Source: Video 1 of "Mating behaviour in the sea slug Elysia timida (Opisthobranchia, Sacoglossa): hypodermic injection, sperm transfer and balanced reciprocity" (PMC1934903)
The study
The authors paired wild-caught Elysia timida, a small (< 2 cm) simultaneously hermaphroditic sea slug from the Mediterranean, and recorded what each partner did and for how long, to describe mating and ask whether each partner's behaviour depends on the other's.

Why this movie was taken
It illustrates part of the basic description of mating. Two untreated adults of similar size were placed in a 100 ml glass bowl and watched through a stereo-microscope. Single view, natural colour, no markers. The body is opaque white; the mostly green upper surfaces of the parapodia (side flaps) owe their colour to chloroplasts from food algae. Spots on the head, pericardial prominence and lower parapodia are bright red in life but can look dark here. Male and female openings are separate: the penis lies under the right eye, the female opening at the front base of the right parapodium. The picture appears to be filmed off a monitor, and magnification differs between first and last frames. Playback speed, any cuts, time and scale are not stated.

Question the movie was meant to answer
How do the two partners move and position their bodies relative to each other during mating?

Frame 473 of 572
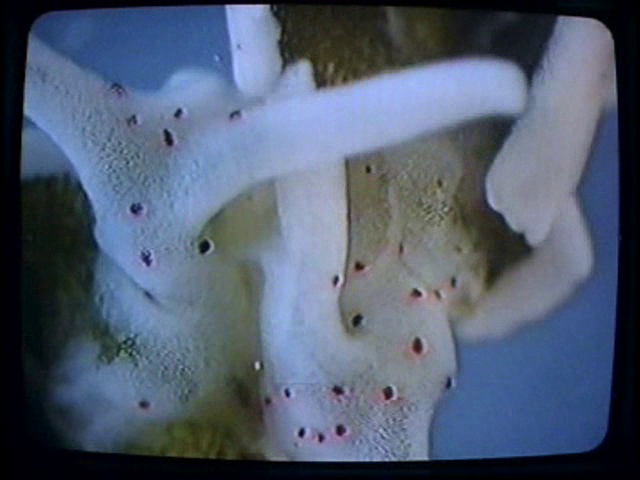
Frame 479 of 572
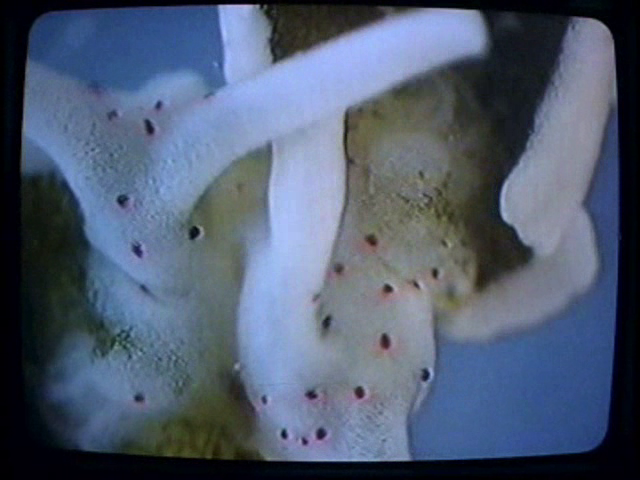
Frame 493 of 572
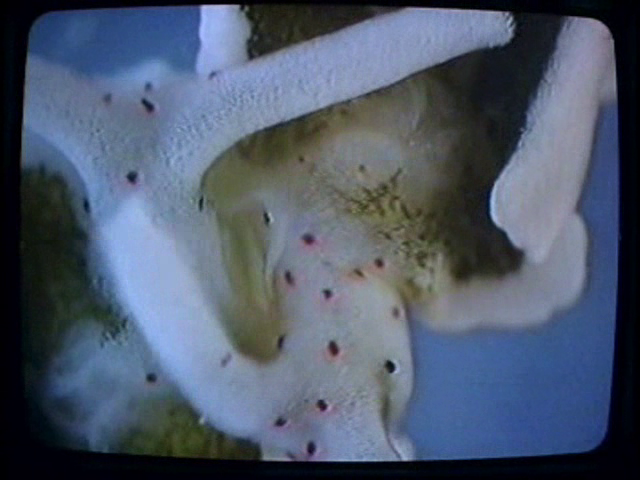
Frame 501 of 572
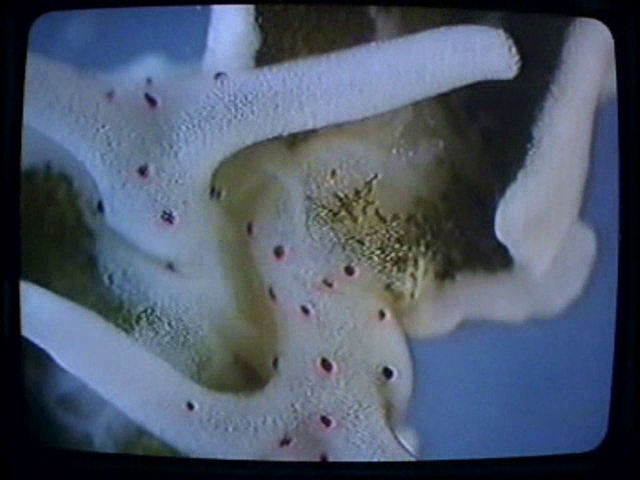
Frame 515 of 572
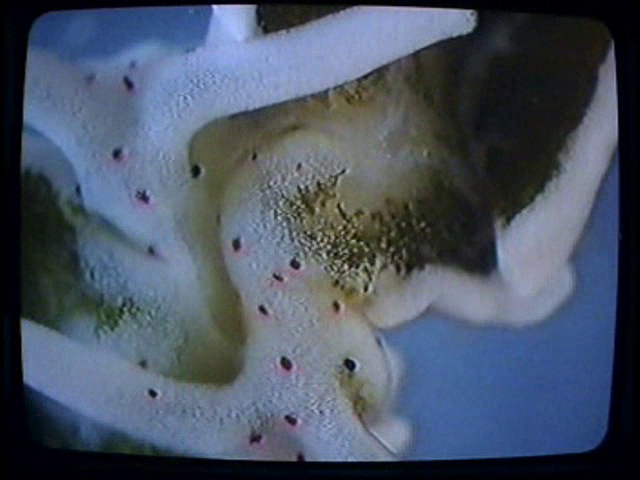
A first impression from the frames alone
A thin pale ribbon appears briefly from the lower slug's sub-ocular region onto the partner's neck. Seen: at 493 a thin translucent fold with a bright edge borders the groove beside the lower slug's right eye. By 501–505 a pale ribbon lies on the upper slug's neck beside that eye, and by 515 it is gone. Background: the penis lies under the right eye. Known: sacoglossans can inject sperm through skin. Inference: position and short life fit a brief penial probe or injection on the neck. My notes favoured a skin crease because the ribbon flattened along the neck, and that remains at least as likely. The summary leaves this episode out.

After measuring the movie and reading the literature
Slug's see-through organ slides over partner's neck
In one filmed pair, a pale ribbon crossing a sea slug's neck belongs to its partner and is probably the partner's already extended, see-through penis, part of the described courtship, with no sign in the film of an injection.

Two limits come first. The film never resolves the tip or base opening of the structure, so its identity as a penis is inferred. Injection beneath the skin would need histology. Everything below rests on one episode in one pair.

As two Elysia timida close into the copulation position, a pale translucent arc lies between the lower slug's right eye and the upper slug's neck. The first reader offered a penial probe or injection, or a crease of neck skin. The crease is contradicted. Three of three red neck spots in the arc's path lose contrast in turn and recover, while two off-path spots do not. The crest stays 70-91 pixels from the lower slug's eye while moving about 83 pixels past a neck spot. A search without hand-placed seeds agrees up to frame 500 (68-85 pixels from the eye, 62 pixels past the spot), then fails on skin speckle. Neck spots shift only 15-29 pixels among themselves over 490-505. The crest also drifts some 20 pixels outward from the eye, so it is not rigidly fixed there.

Nor is it brief. A tapering translucent appendage hangs below the same eye at 399-453 and lies against or over the partner's rhinophore base at 456-483. The rhinophore hides it for about three frames and swings away, so the 'appearance' is mostly an unveiling. Whether it ends by withdrawal or by sliding out of sight cannot be told.

The best explanation is the already everted penis, about 80%. The paper describes a transparent penis under the right eye, kept everted throughout mating in 20 of 25 pairs, and Fig. 1C draws it reaching the partner. The main rival, another fold of the lower slug's head (about 13%), would pass the same two movement tests; only the earlier tapering shape speaks against it.

Injection is unsupported but not excluded. Contact slides, and the neck is no brighter afterwards, though no true white-fluid control was available. The neck lies outside the main field in Fig. 4, yet 4 of 132 transfers were on the head.

The neck sweep was seen in 0 of 2 other movies; one shows a possibly related lobe. All eight figures were viewed; Figs 5-8 only plot durations and counts. The nearest paper is the source itself. What remains is one unremarked detail of a behaviour it already describes. Side-view filming that resolves the tip would decide between penis and head fold, and between probing and passive sliding.

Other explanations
1. Crease in the upper slug's own neck: about 3%. Against: 3 of 3 spots veiled and uncovered in turn; shift of 62-83 px versus 15-29 px of neck deformation.
2. Another fold of the lower slug's head (lateral lip, head margin, penial sheath): about 13%. For: broad base, no tip, and it would pass the same two tests. Against: the earlier long taper.
3. Mucus strand or sheet held by the lower slug: about 3%. For: transparent, bright edge. Against: stable base and thick taper.
4. Something else or artefact: about 1%. No splice, and doubling is confined to single spots.
Separate question, given the penis reading: injection into the neck at this moment, about 5%. Against: sliding contact, no visible residue. For: the paper records 4 of 132 transfers on the head.

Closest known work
PMC1934903 (opened; source and nearest): same species and movie; everted transparent penis kept out through circling and reaching over the partner. Left as new: only the unremarked detail that, in this one pair, a translucent organ passes over the partner's rhinophore base and neck before the copulation position is complete.
PMC3898781 (opened, keyword passages): E. timida mates 'as previously described'; adds nothing.
PMC3425583 (not opened; abstract opening): Siphopteron quadrispinosum pierces the partner with a penile stylet; an armed organ and real piercing.
PMC3984499 (not opened; abstract opening): review of gland products injected through the body wall; background.

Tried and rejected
Neck-stabilised crops: residual 0.7-2 px at 488-496 but 6.6 px at 508 because the neck bends; distances used instead. Automatic S1 track failed while veiled, redone by hand. Seed-free crest search agrees to 500 and fails later. Hand-seeded crest at 494 is doubtful. S7 dropped as a control before 499 because the search missed it, and it gives one low value (25) at 507. Residue test lacks a true white-fluid control. Timing not attempted. Four searches returned no other open paper naming this contact.

